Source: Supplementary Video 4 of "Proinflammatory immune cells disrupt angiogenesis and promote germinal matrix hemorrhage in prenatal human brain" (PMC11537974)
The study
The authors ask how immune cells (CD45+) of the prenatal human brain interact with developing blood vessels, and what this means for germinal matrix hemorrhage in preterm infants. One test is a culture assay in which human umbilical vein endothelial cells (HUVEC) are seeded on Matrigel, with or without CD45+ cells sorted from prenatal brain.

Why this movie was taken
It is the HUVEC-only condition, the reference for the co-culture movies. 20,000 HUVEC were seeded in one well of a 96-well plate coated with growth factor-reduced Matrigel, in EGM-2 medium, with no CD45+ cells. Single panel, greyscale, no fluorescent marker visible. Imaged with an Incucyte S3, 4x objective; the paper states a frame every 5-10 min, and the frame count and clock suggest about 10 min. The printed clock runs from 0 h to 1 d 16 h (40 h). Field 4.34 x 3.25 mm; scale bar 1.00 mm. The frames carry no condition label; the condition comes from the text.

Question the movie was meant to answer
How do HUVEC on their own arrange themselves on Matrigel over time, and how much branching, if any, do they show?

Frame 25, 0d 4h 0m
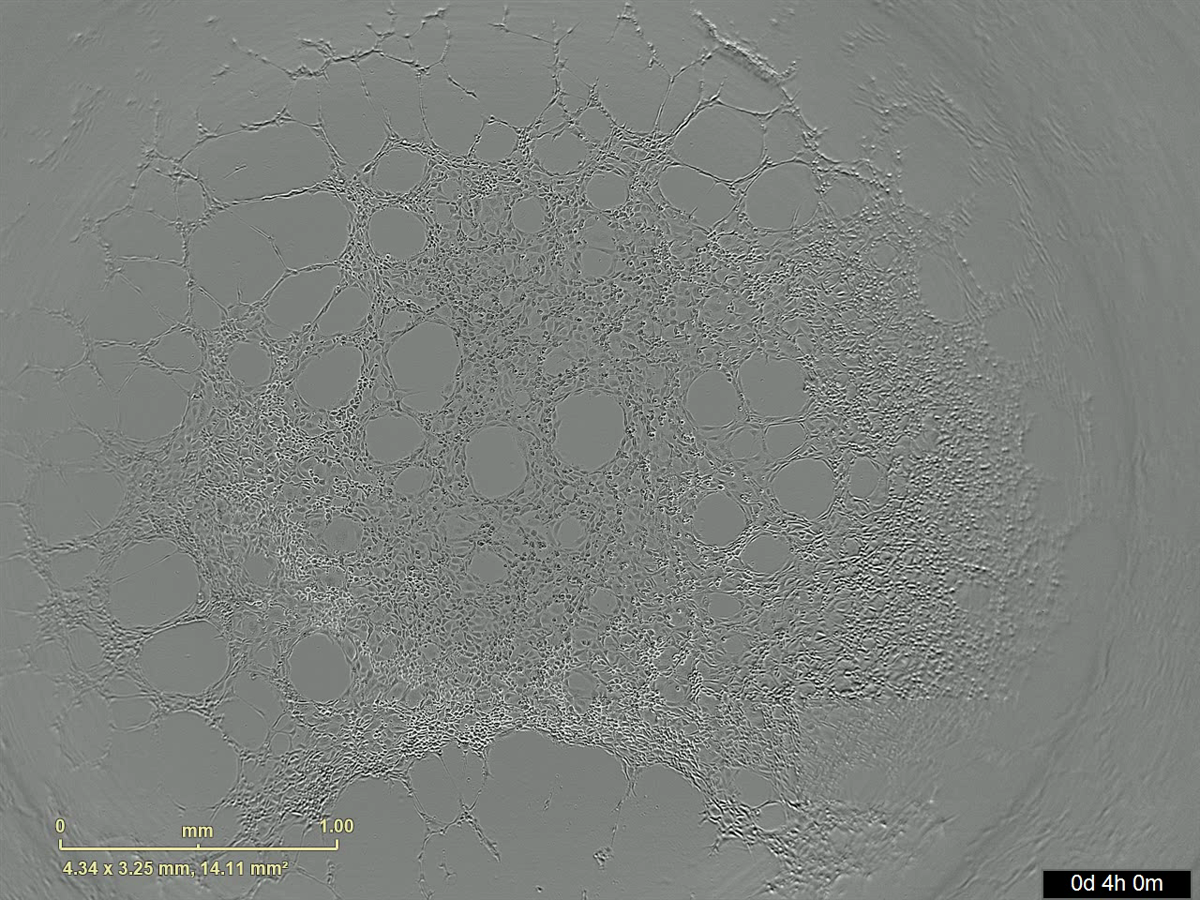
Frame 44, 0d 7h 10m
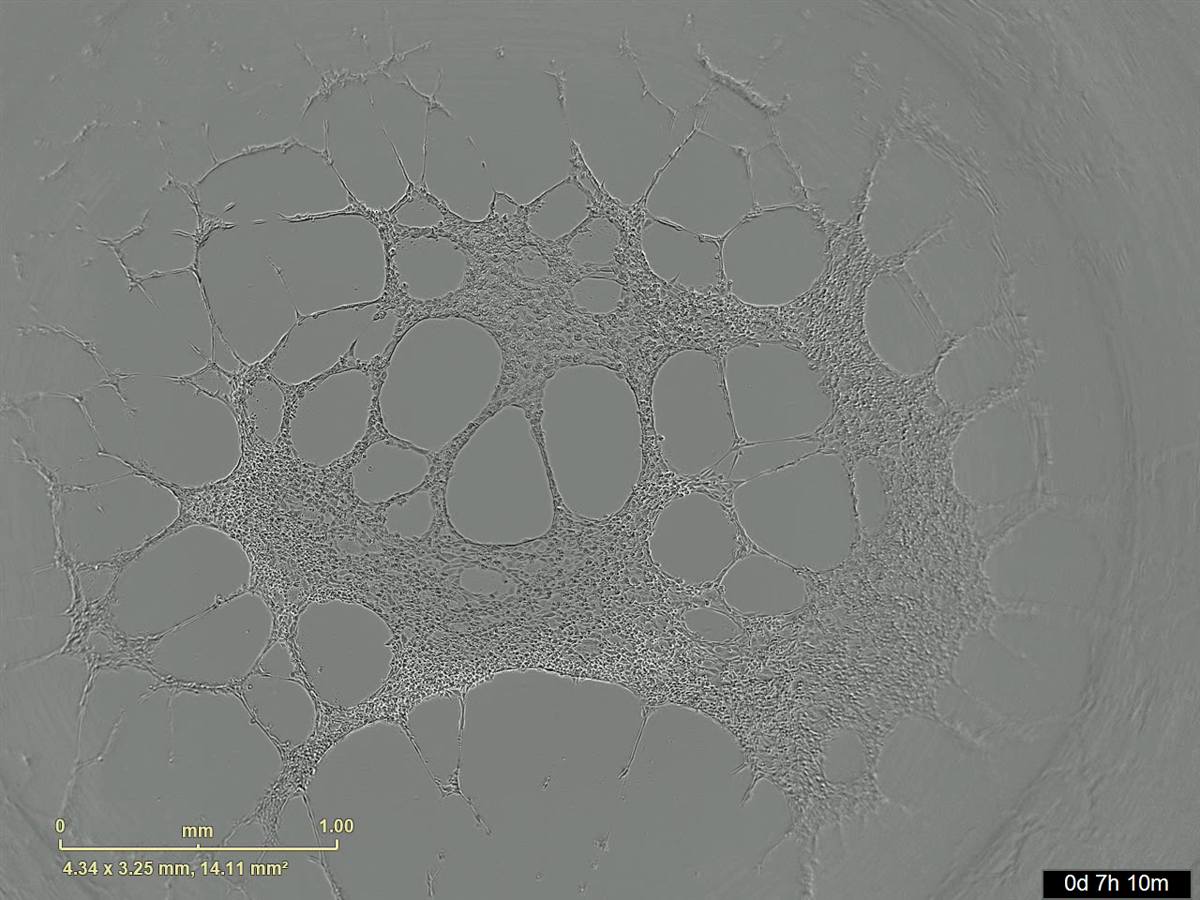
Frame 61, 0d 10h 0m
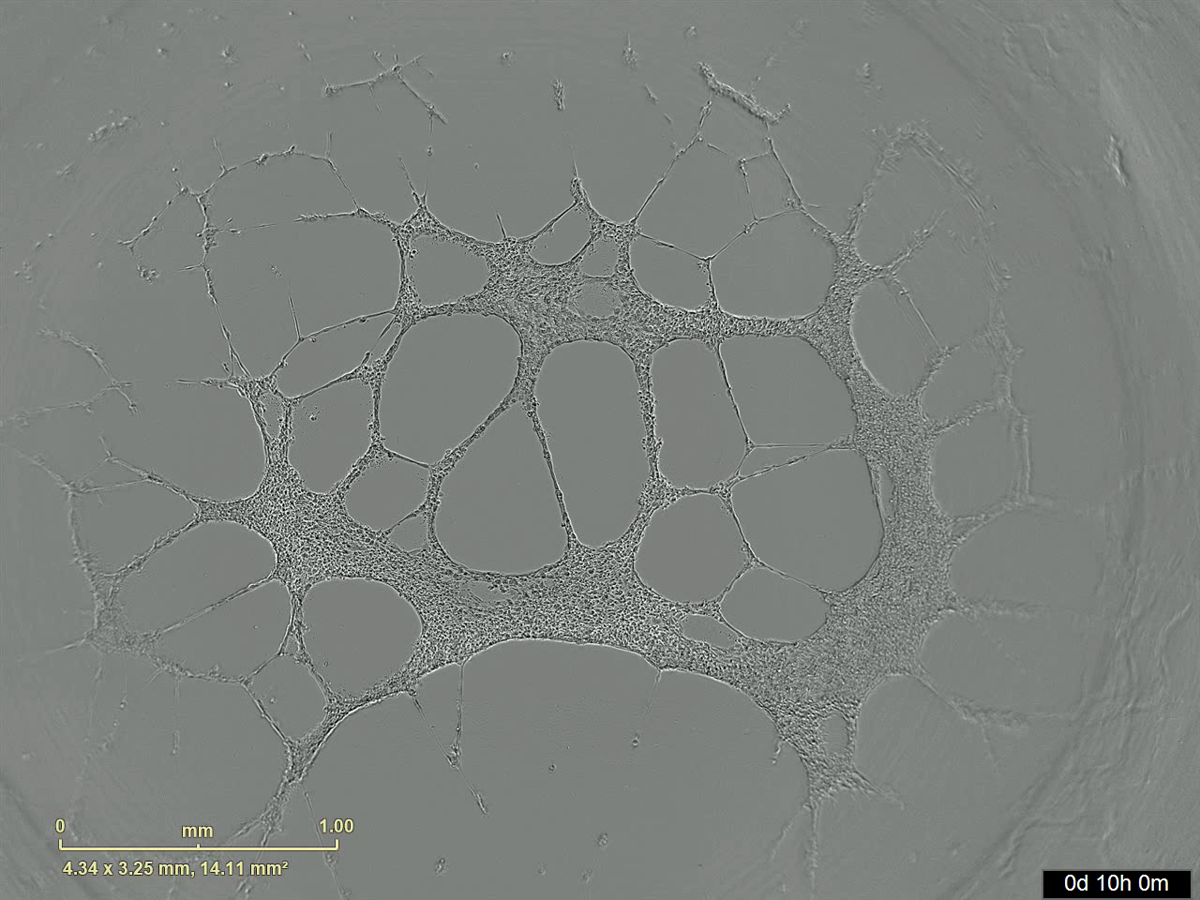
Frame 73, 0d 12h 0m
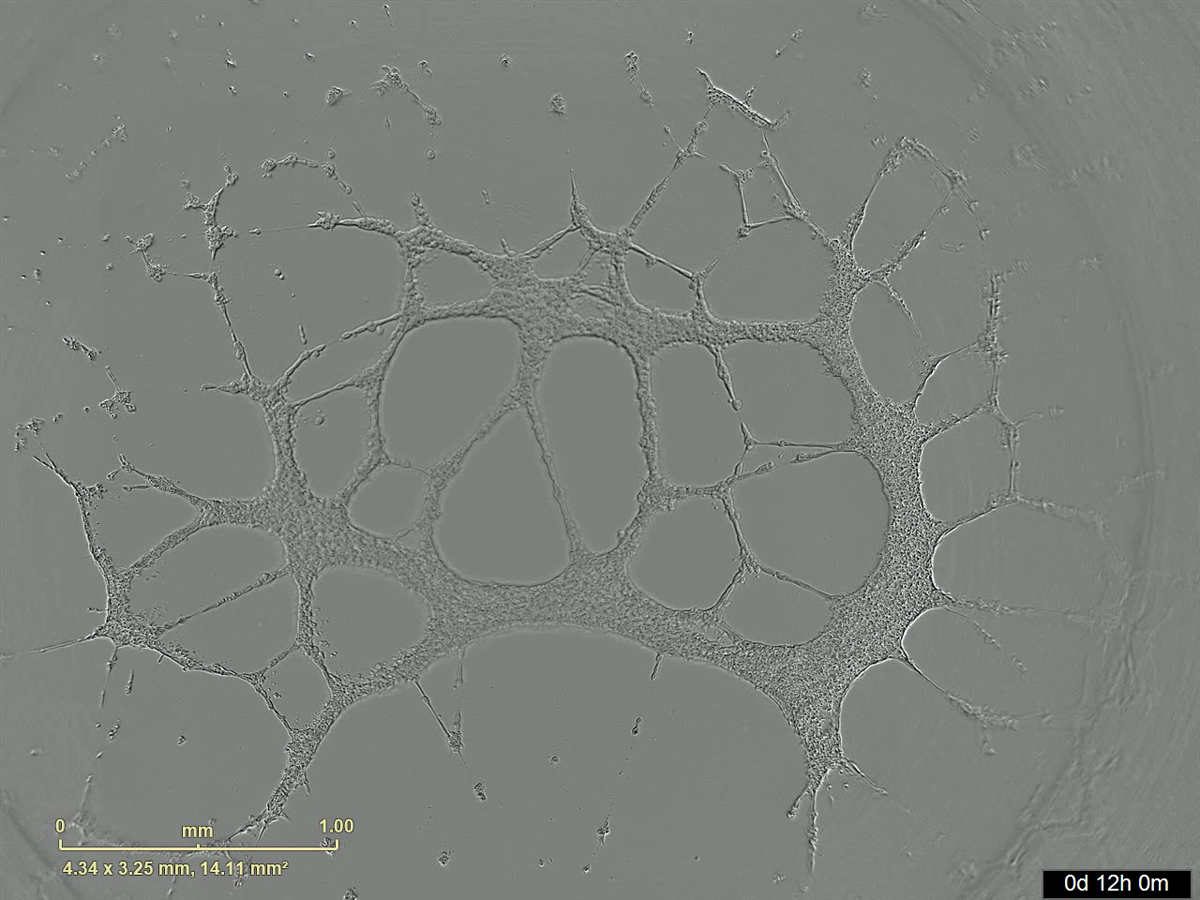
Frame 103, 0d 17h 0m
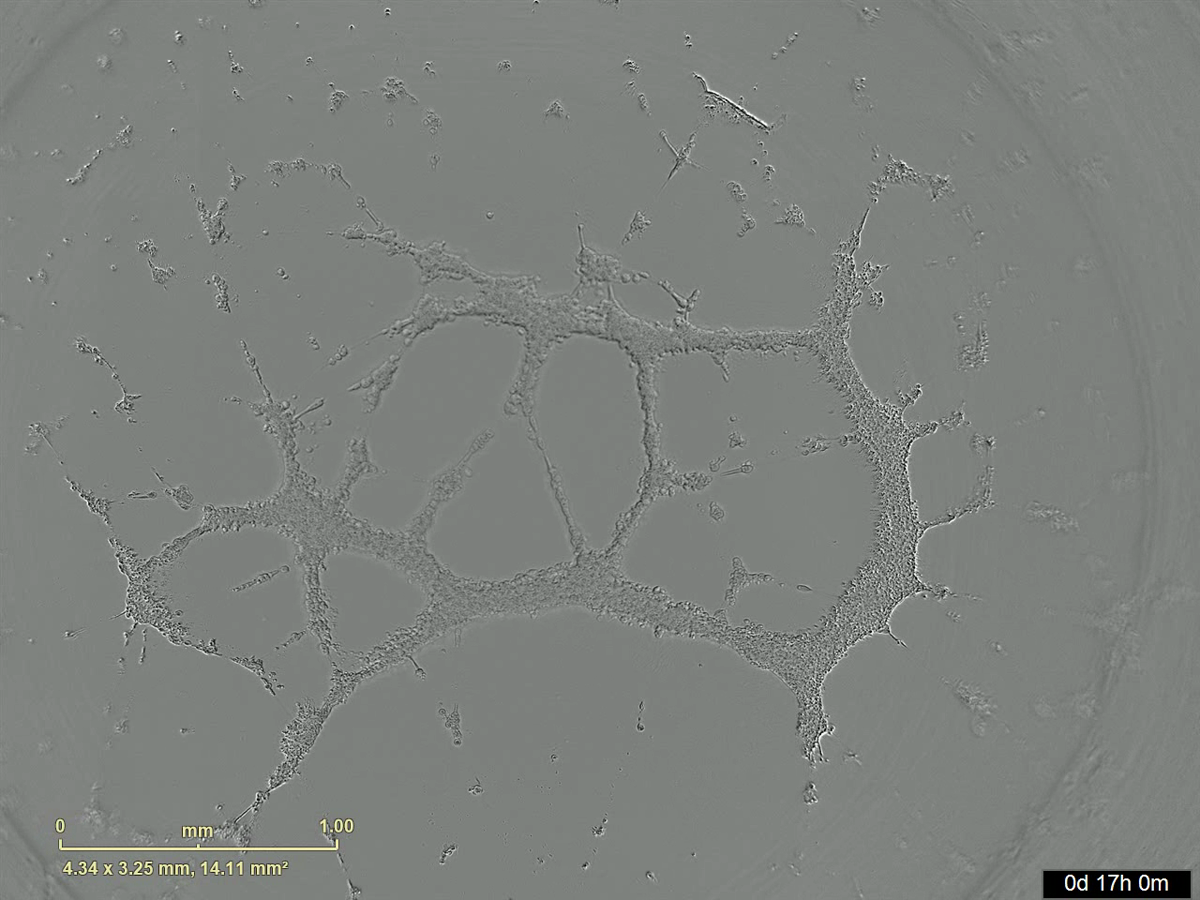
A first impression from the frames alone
Ability to repair a broken cord seems to disappear with time: larger early gaps are bridged, a very small late gap never is. Seen (notes and sheets): the upper-left cord opens at about 5 h and is continuous again by 5 h 20 min; a neighbouring strut rejoins within 10 min; a gap of about 0.13 mm is bridged between 13 h 20 min and 14 h. The gap of about 0.02 mm opened at 19 h 40-50 min is still open at 40 h, although cells sit on both sides. Inference: gap width and tension alone explain this poorly, because the smallest gap persists when pull appears weakest. HUVEC may have lost protrusive activity, cohesion or the residual thread that guides repair. This separates loss of repair from excess breakage as a cause of network collapse.

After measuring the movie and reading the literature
Broken cell cords stop rejoining; cause unresolved
In one dish of blood-vessel cells, 4 of 7 inspected strands that broke before 12 hours rejoined and none of 11 later ones visibly did, but the breaks were picked by eye and not matched for gap width or pull, so a true loss of repair ability is not shown.

The claim needs matched gaps made at different ages in replicate wells, with markers at the cut ends. None of that can be done here, so loss of a repair ability is not demonstrated.

Endothelial cells on soft Matrigel pull into cords around holes; cords thin, snap and holes merge. The first reader proposed that broken cords rejoin early but not late. I inspected breaks by eye. Of seven opening before 12 h, four rejoined, including the right-central cord that parted at 11 h 40 and was continuous at 13 h 50; three did not. Of ten opening at 12.5-17.5 h, none visibly rejoined, and the repaired cord itself failed again near 16 h. One opened at 19 h 40-50 and was not resolved as fused. The direction therefore agrees with the first reader. But these 18 breaks come from one well, were chosen and scored unblinded, share neighbours and differ in width and geometry. A noisy automated score gives 20 persistent breaks and 3 bridges at 4-16 h, with one bridge in each four-hour bin, which does not itself show a decline.

Two supporting details change. The supposedly repaired neighbouring strut only thinned to a thread. The tiny late gap was not inert: it narrowed from 18-29 um to a mostly unresolved 0-12 um by about 22 h 40. A cleft remains visible to 40 h, too narrow at 4x to decide contact.

Two of my own explanations were cut back. A thin thread bridges the long early gap, but threads also persist in at least three breaks that stayed open, so a thread is not enough. The culture does become nearly static: same-focus correlation over about an hour is 0.11-0.25 to 20 h, 0.43 at 23 h and about 0.7 or more from 26 h. That can explain why the late cleft froze, but not the failures at 12.5-17.5 h, when motion was still high.

I favour contractile coarsening, with retracting ends, followed by culture decline (about 55%), over a true decline in rejoining (about 30%). Tension, adhesion and viability are unmeasured.

The co-culture movies offer no replicate; candidate late bridges inspected in Video 5 were focus flicker. The paper plots falling branch length in HUVEC-only wells but scores no breaks or rejoining. Break-and-retract coarsening and decline after about 8 h are already published. What remains is a small tally worth a replicate count.

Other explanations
(a) Real age-dependent decline in rejoining, starting about 12-14 h, before arrest: about 30%. For: 4/7 then 0/10 then 0/1. Against: 3 of 7 early breaks also failed; no width or tension matching; late gap narrowed. (b) Late gap actually fused but unresolved: about 10%. For: masks join the tips in most frames after 136. Against: cleft visible by eye at frames 191-241. (c) Local obstacle or damaged gel at the cleft: about 5%; none visible, not testable. (d) Focus artefact for the opening: rejected, because it opens over 10 frames before the focus switching.

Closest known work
Nearest: PMC6834294 (opened in passages). In Matrigel patterning 'long and narrow clusters eventually break and retract, letting the adjacent holes merge', with no expansion of any part; includes a HUVEC movie. Same: breakage-led contractile coarsening. Differs: no rejoining scored against age in the passages read. PMC3013101 (opened in passages): HUVEC on Matrigel peak at about 8 h, then degrade and detach, most by 24 h. Same: time-limited network. Differs: no break or repair scores; here rounded cells stay. PMC4401640 (abstract only): in vivo vessel regression as reverse anastomosis. Left as new: only a small one-well tally of rejoining by age.

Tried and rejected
Residual thread as the deciding factor: rejected as sufficient. Culture arrest as explanation for all failures: rejected for 12.5-17.5 h. Lacuna merge/split counts without persistence: focus flicker. Looser list of 34 seed pairs: duplicates and transitive or focus-driven rejoins, ratio not used. Video 5 late bridges at frames 132 and 242: flicker. Empty-row gap measure: threshold-sensitive. Motility against Videos 5 and 7: not focus-matched, not used.

